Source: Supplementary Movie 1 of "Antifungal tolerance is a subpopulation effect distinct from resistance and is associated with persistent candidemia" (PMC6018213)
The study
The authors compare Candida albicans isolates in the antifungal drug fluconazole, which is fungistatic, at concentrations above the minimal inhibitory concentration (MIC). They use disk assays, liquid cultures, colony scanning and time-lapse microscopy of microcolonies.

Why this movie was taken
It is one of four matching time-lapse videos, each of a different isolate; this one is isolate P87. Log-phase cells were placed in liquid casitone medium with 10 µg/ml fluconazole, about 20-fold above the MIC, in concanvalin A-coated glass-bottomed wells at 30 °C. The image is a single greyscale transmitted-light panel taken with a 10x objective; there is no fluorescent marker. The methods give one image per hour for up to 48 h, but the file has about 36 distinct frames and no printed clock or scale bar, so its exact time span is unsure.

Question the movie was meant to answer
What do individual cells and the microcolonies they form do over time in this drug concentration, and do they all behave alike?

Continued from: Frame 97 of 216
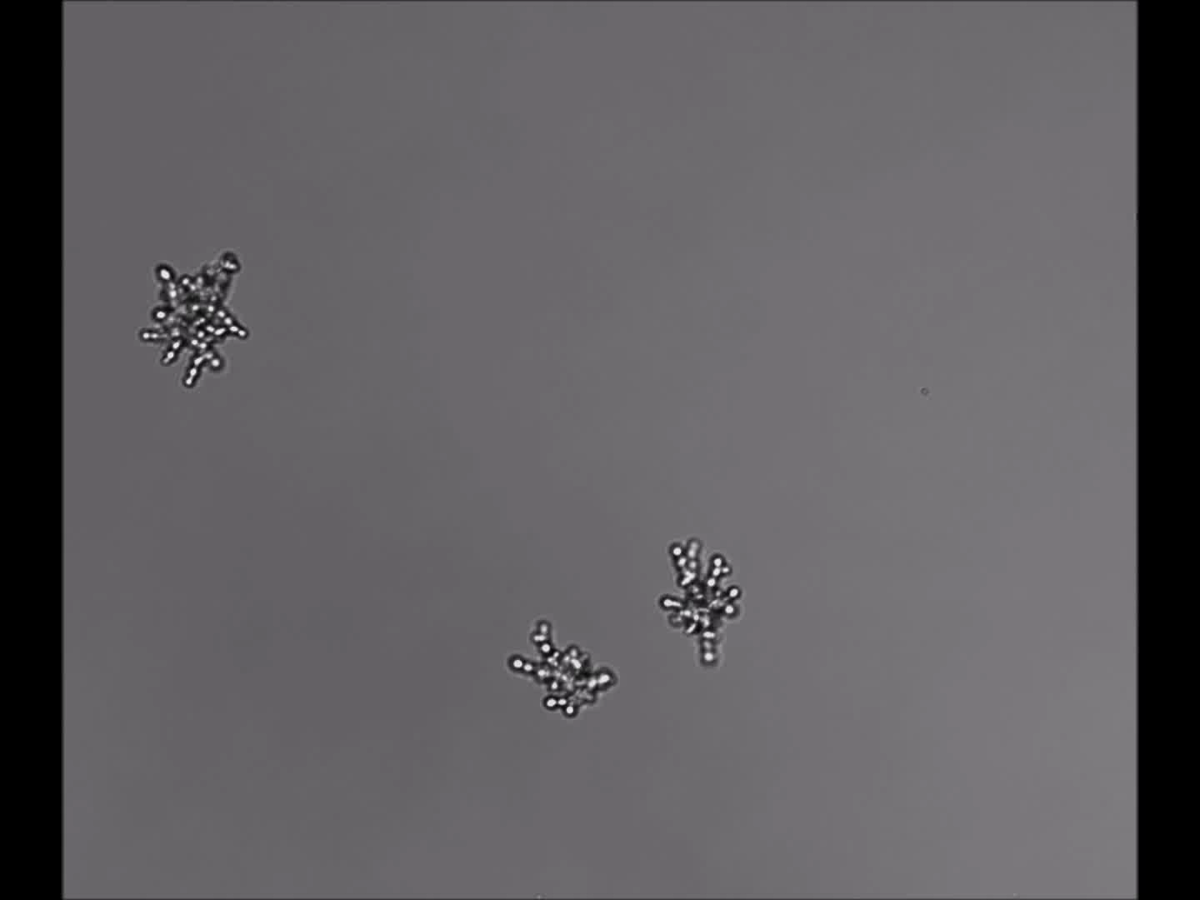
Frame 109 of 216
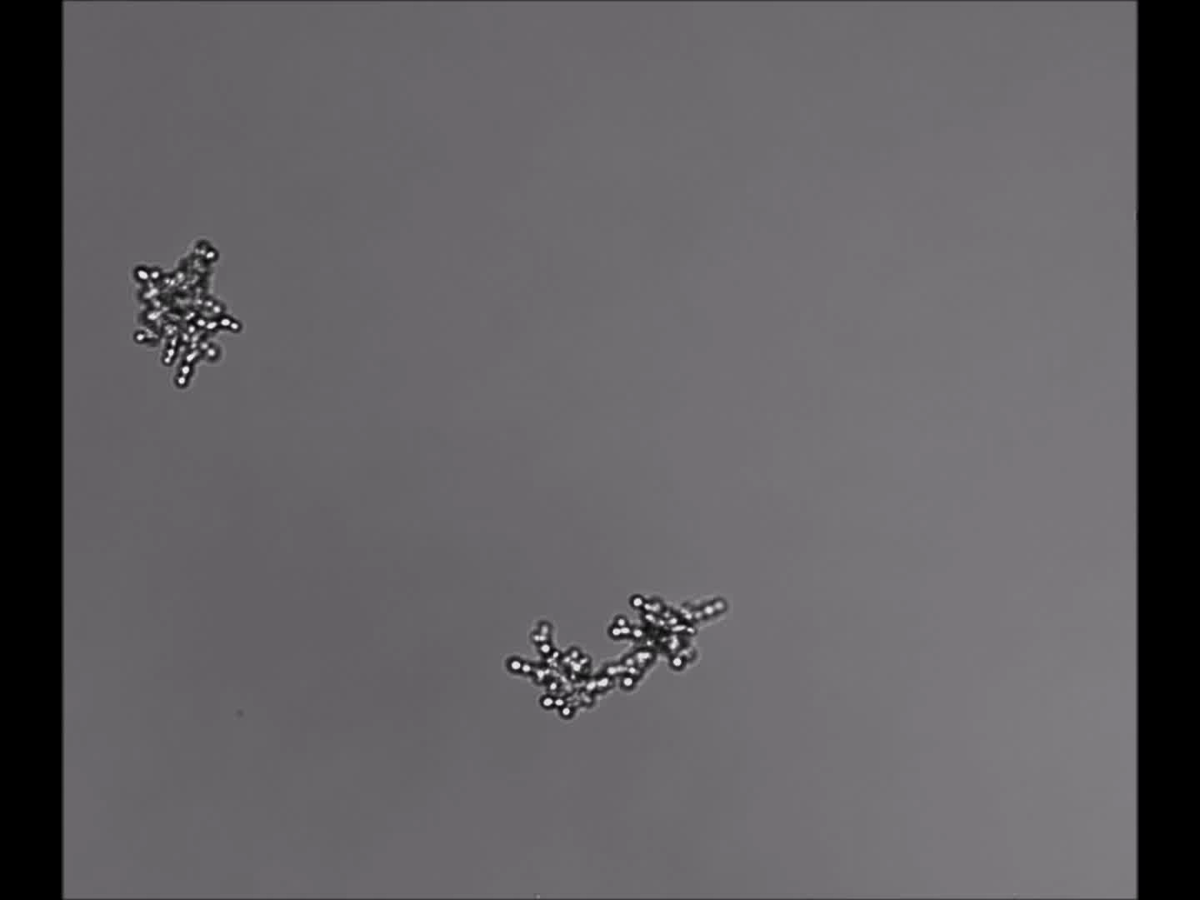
The smallest microcolony has now lost its hold on the glass. It pivots slightly at first, then turns through a much larger angle and shifts until a forked arm meets the middle colony. The three-body chain opposite that arm swings round with it, so the lineage moves as one nearly rigid unit, held by its mother-daughter junctions. The bridge between the colonies therefore comes from movement, not a burst of budding. The cells may be touching through their walls, perhaps with some adhesin binding, or only overlapping in projection; nothing here shows fusion.

The middle colony hardly moves, so it gives the cleanest growth comparison: its arms keep almost the same number of bodies, with no clear new bud. Its division is probably slow under fluconazole, though too little time has passed to call it arrested. The isolated colony looks fuller between its arms on one flank, suggesting modest budding, but it has also tilted or shifted. No cells visibly lyse.

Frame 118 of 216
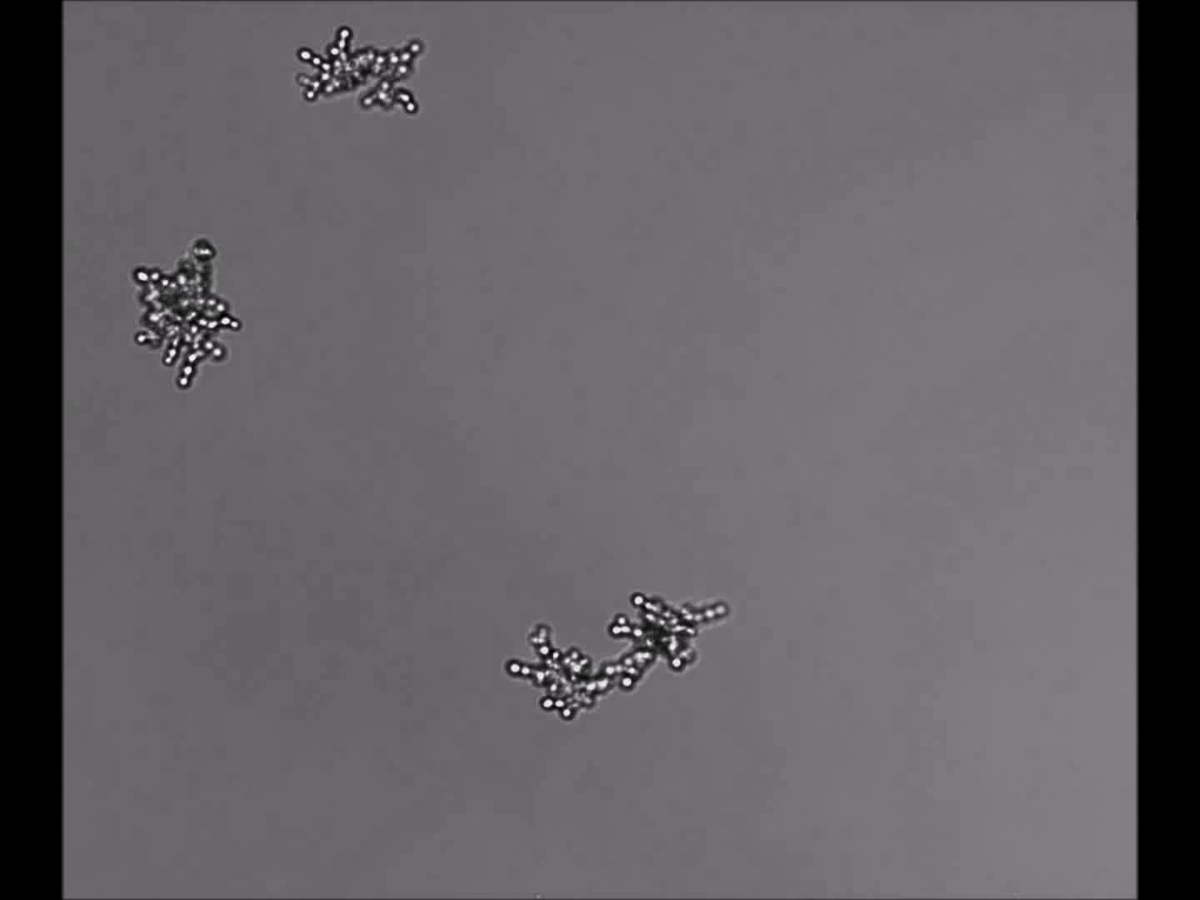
A fourth microcolony has come into view near the isolated one, already fully branched. Dozens of cells cannot bud in one interval, so this lineage must have grown elsewhere in the well and been carried in by liquid movement, or sunk from above the focal plane. It has the same beaded, attached arms, with roughly 25 to 30 visible bodies and no hyphae. Its starting size is unknown, so it gives no division rate, but it suggests that forming branched, unseparated clusters under fluconazole is common in this isolate. It also shows that loose colonies travel, so colony number here does not measure reproduction.

The three original lineages barely change, with no clear new bud, which fits slow division but is too short a time to show arrest. The two neighbours keep their bridge through this one imaging step, which does not establish that they adhere. At the isolated colony's upper tip, two cells now appear as one darker, blurred body, probably because that arm tilted out of focus and they overlap; this is not evidence of swelling or lysis.

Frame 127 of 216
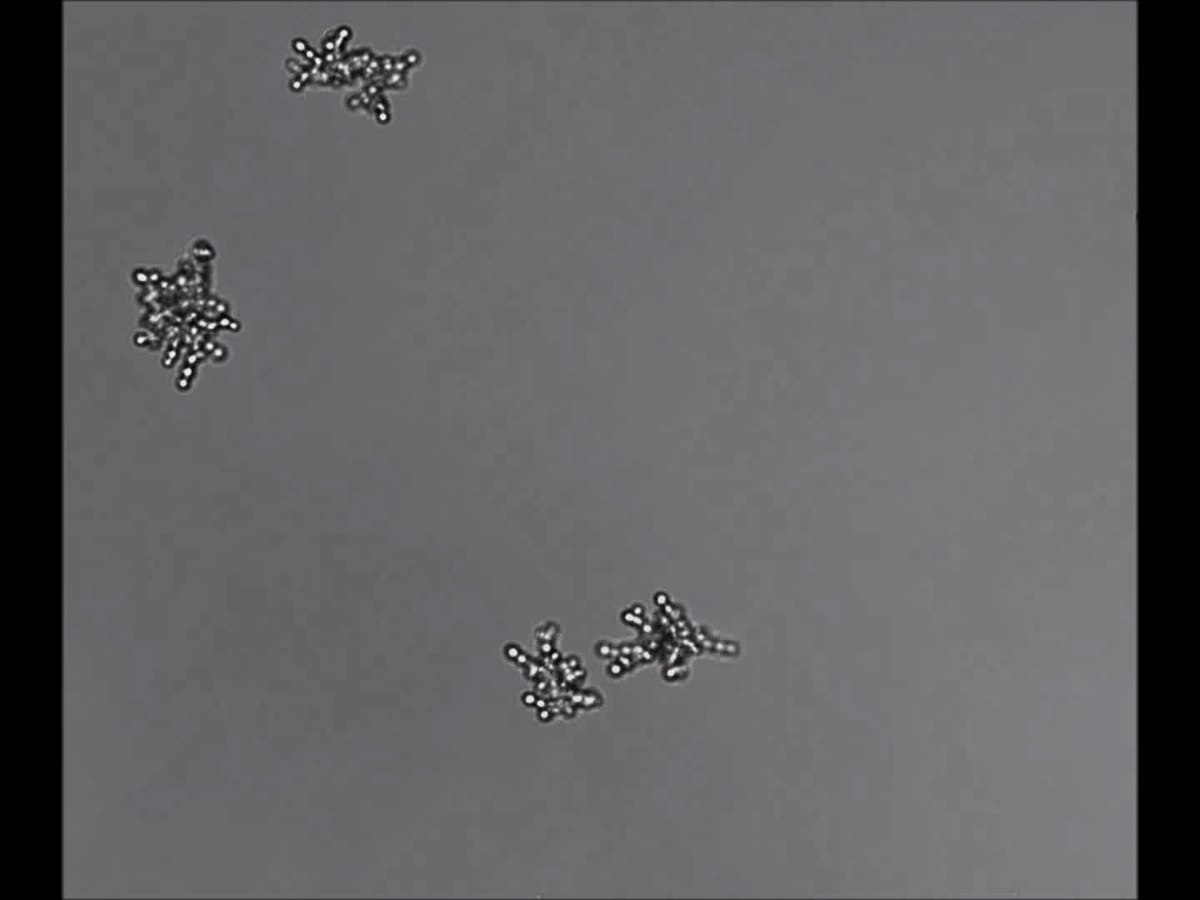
The contact between the neighbouring colonies was only a weak hold, and it has now come apart. Between two successive images both colonies turn as units, and the smaller one's forked arm swings clear of the middle one with its paired tips still on it. Mother-daughter junctions therefore outlast the contact between lineages, as expected if siblings share septal wall while neighbours merely touch, adhere weakly or overlap in projection.

The newly arrived colony turns too, while the isolated one stays still. Turning of three loose clusters in the same step suggests liquid flow rather than growth, with the isolated colony still anchored to the coated glass.

I see no clear new bud in any lineage. In the isolated colony, where movement does not confuse the comparison, the arms are essentially unchanged, so division under fluconazole is probably slow now, though this single step cannot show arrest. No lysis is visible.

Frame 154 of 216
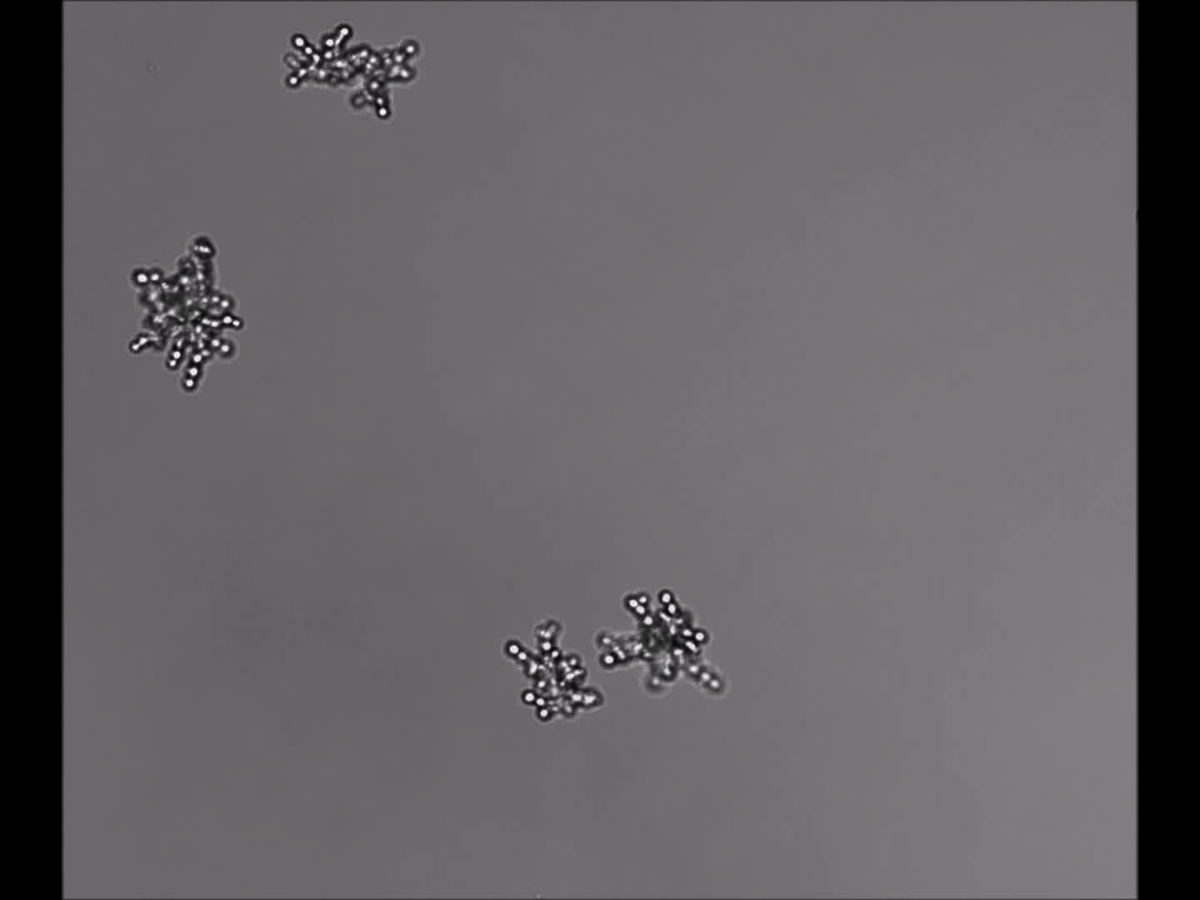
Cell division is now very slow in these lineages under fluconazole, though not wholly stopped. The middle colony gives the cleanest test because it stays in place: its arms and tips match almost one for one, with no clear new bud over three more images, probably about three hours. In the isolated colony, one flank arm is the exception. A narrow body appears at its tip and rounds up over two images while the neighbouring arms hold their places, so one cell has probably budded, although a slight tilt of that arm could contribute. Against the early rate, when colonies nearly doubled in two images, this is a strong slowing. Falling ergosterol and accumulating altered sterols probably now limit bud formation, though nutrient depletion or buds hidden in depth could also contribute. The cells keep sharp outlines without visible lysis, as expected of a fungistatic drug, but this does not prove viability.

The smallest colony rolls once, early, then holds nearly still. Its three-body chain swings downward and blurs while another arm comes into focus on that flank, so the new-looking tips are existing cells turned into view. The newcomer changes little, probably through small tilts rather than growth.

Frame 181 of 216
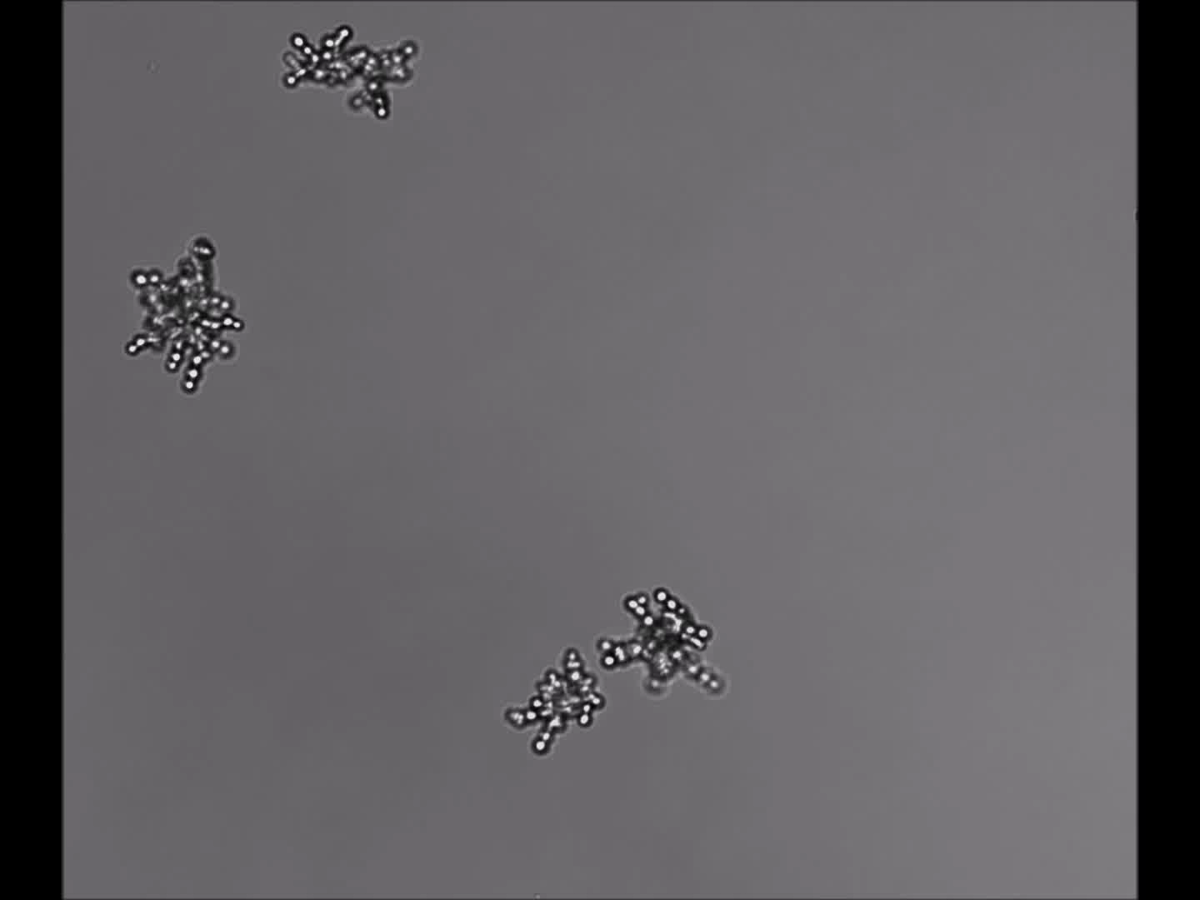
The cells have added little or nothing: division under fluconazole still looks very slow or paused. The isolated colony, still anchored, is now the best test, and its arms and tips match almost one for one over three more images, its area rising only about 2%. With the previous interval, that makes about six images with at most one likely new bud in it, much slower than the early budding. This fits sterol depletion and altered sterols limiting growth after several divisions, although nutrient depletion, crowding or budding hidden in depth could contribute.

The middle colony holds still at first, then turns abruptly as a unit, so a downward arm and a side arm come into view. Its anchorage is still weak, but its mother-daughter junctions hold. Late on, the smallest colony shows more bodies along one upper arm and a sharper side arm; a small tilt is likelier than sudden budding. The newcomer barely changes. No cells visibly lyse, consistent with growth inhibition rather than killing.

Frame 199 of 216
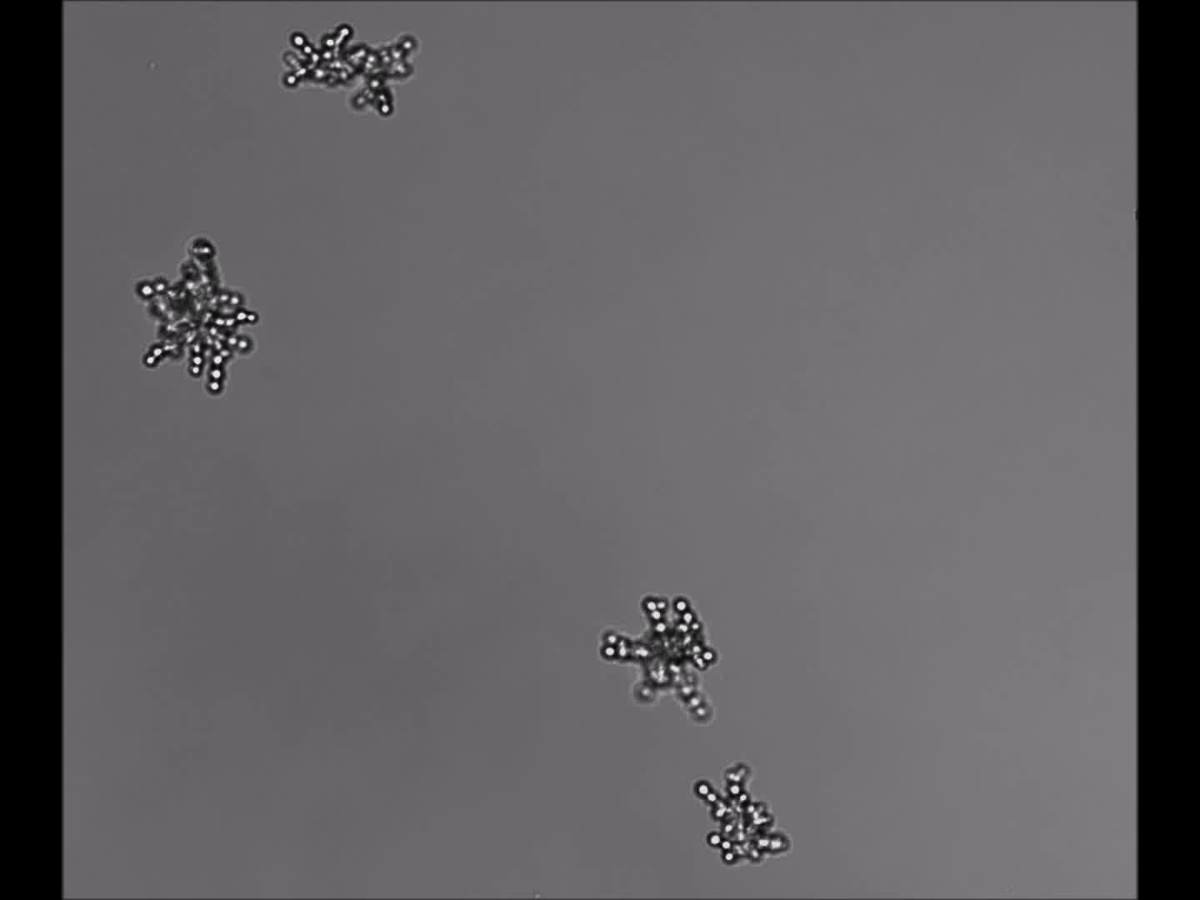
Division still looks very slow or paused under fluconazole, while the hold on the glass keeps failing. The middle colony stays beside the smallest in the first of two new images; in the second it is gone from that place, and a cluster lies on the smallest colony's far side. It is almost certainly the same colony, probably carried by flow: arm for arm and tip for tip it repeats the pose the middle colony held before its last turn. So it has both travelled and rolled back without breaking, and it shows no clear extra bud. The smallest colony turns and shifts slightly, with its arms and three-body chain still matching, so nothing strong joined the two lineages.

The isolated colony swings about its darker upper tip, which hardly moves. Perhaps that arm is its remaining attachment to the concanavalin A, so it is less firmly anchored than I thought. Its arms still match, with no clear new bud over these two images, and the newcomer barely changes. Without visible lysis, this still fits sterol-limited growth, though nutrient depletion and hidden budding remain possible.

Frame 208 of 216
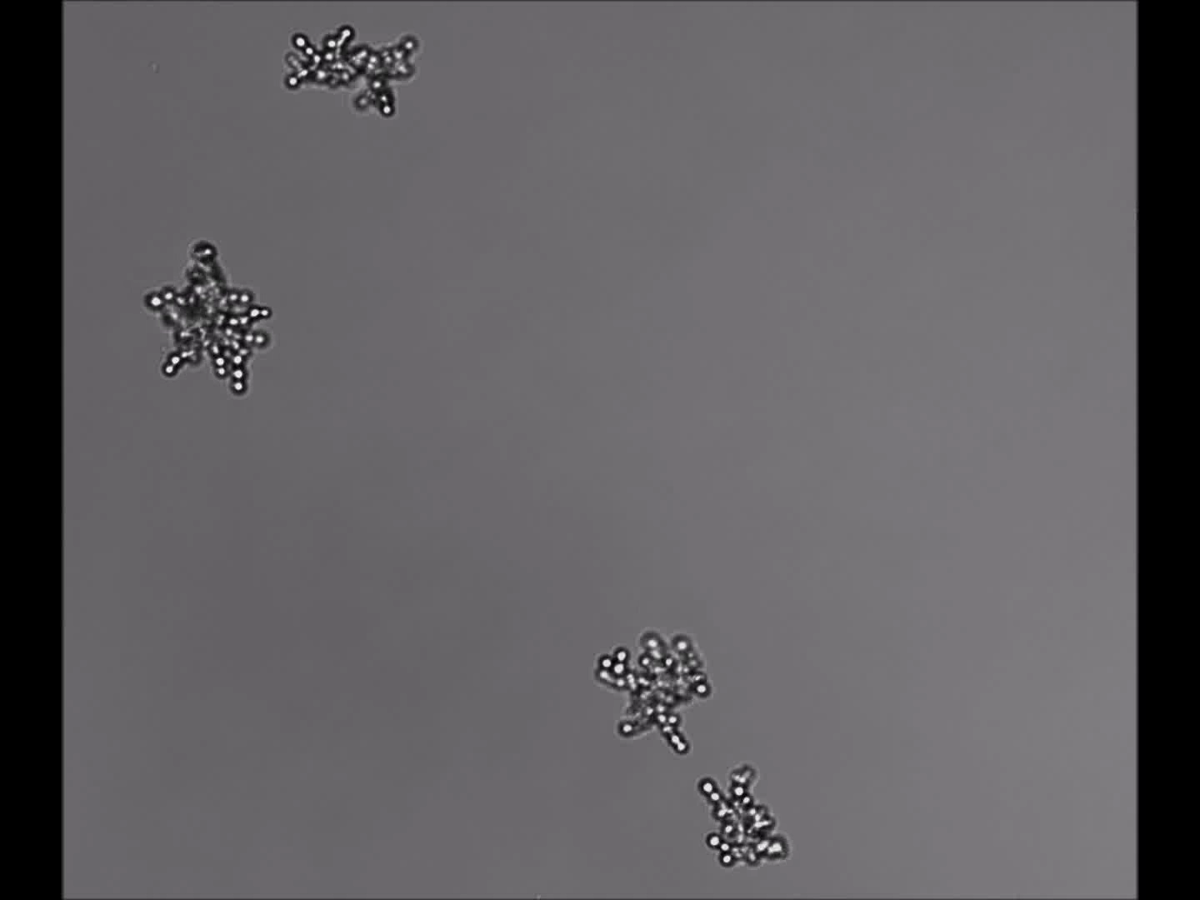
The cells show no clear new bud in this one imaging step, and the main event is an abrupt tilt of the smallest colony, which had already turned in the step before. Its three-body chain and a neighbouring cell come into focus just as its two upright arms blur, and the whole cluster shifts slightly toward the relocated colony, still without clear contact. One side coming into focus as the other leaves it means the lineage rolled as a nearly rigid, three-dimensional body, with mother-daughter junctions holding. Its flank arm now shows about four bodies where two tips were obvious. They are more likely existing cells turned into view than sudden budding, though a bud cannot be excluded.

This strengthens the caution that flat counts miss cells stacked in depth, so slow division is better supported than full arrest. The isolated colony swings further about its upper tip, supporting that arm as its anchor, and its other arms still match. The newcomer and the relocated colony barely change. No lysis is visible, consistent with fluconazole restraining growth rather than killing.

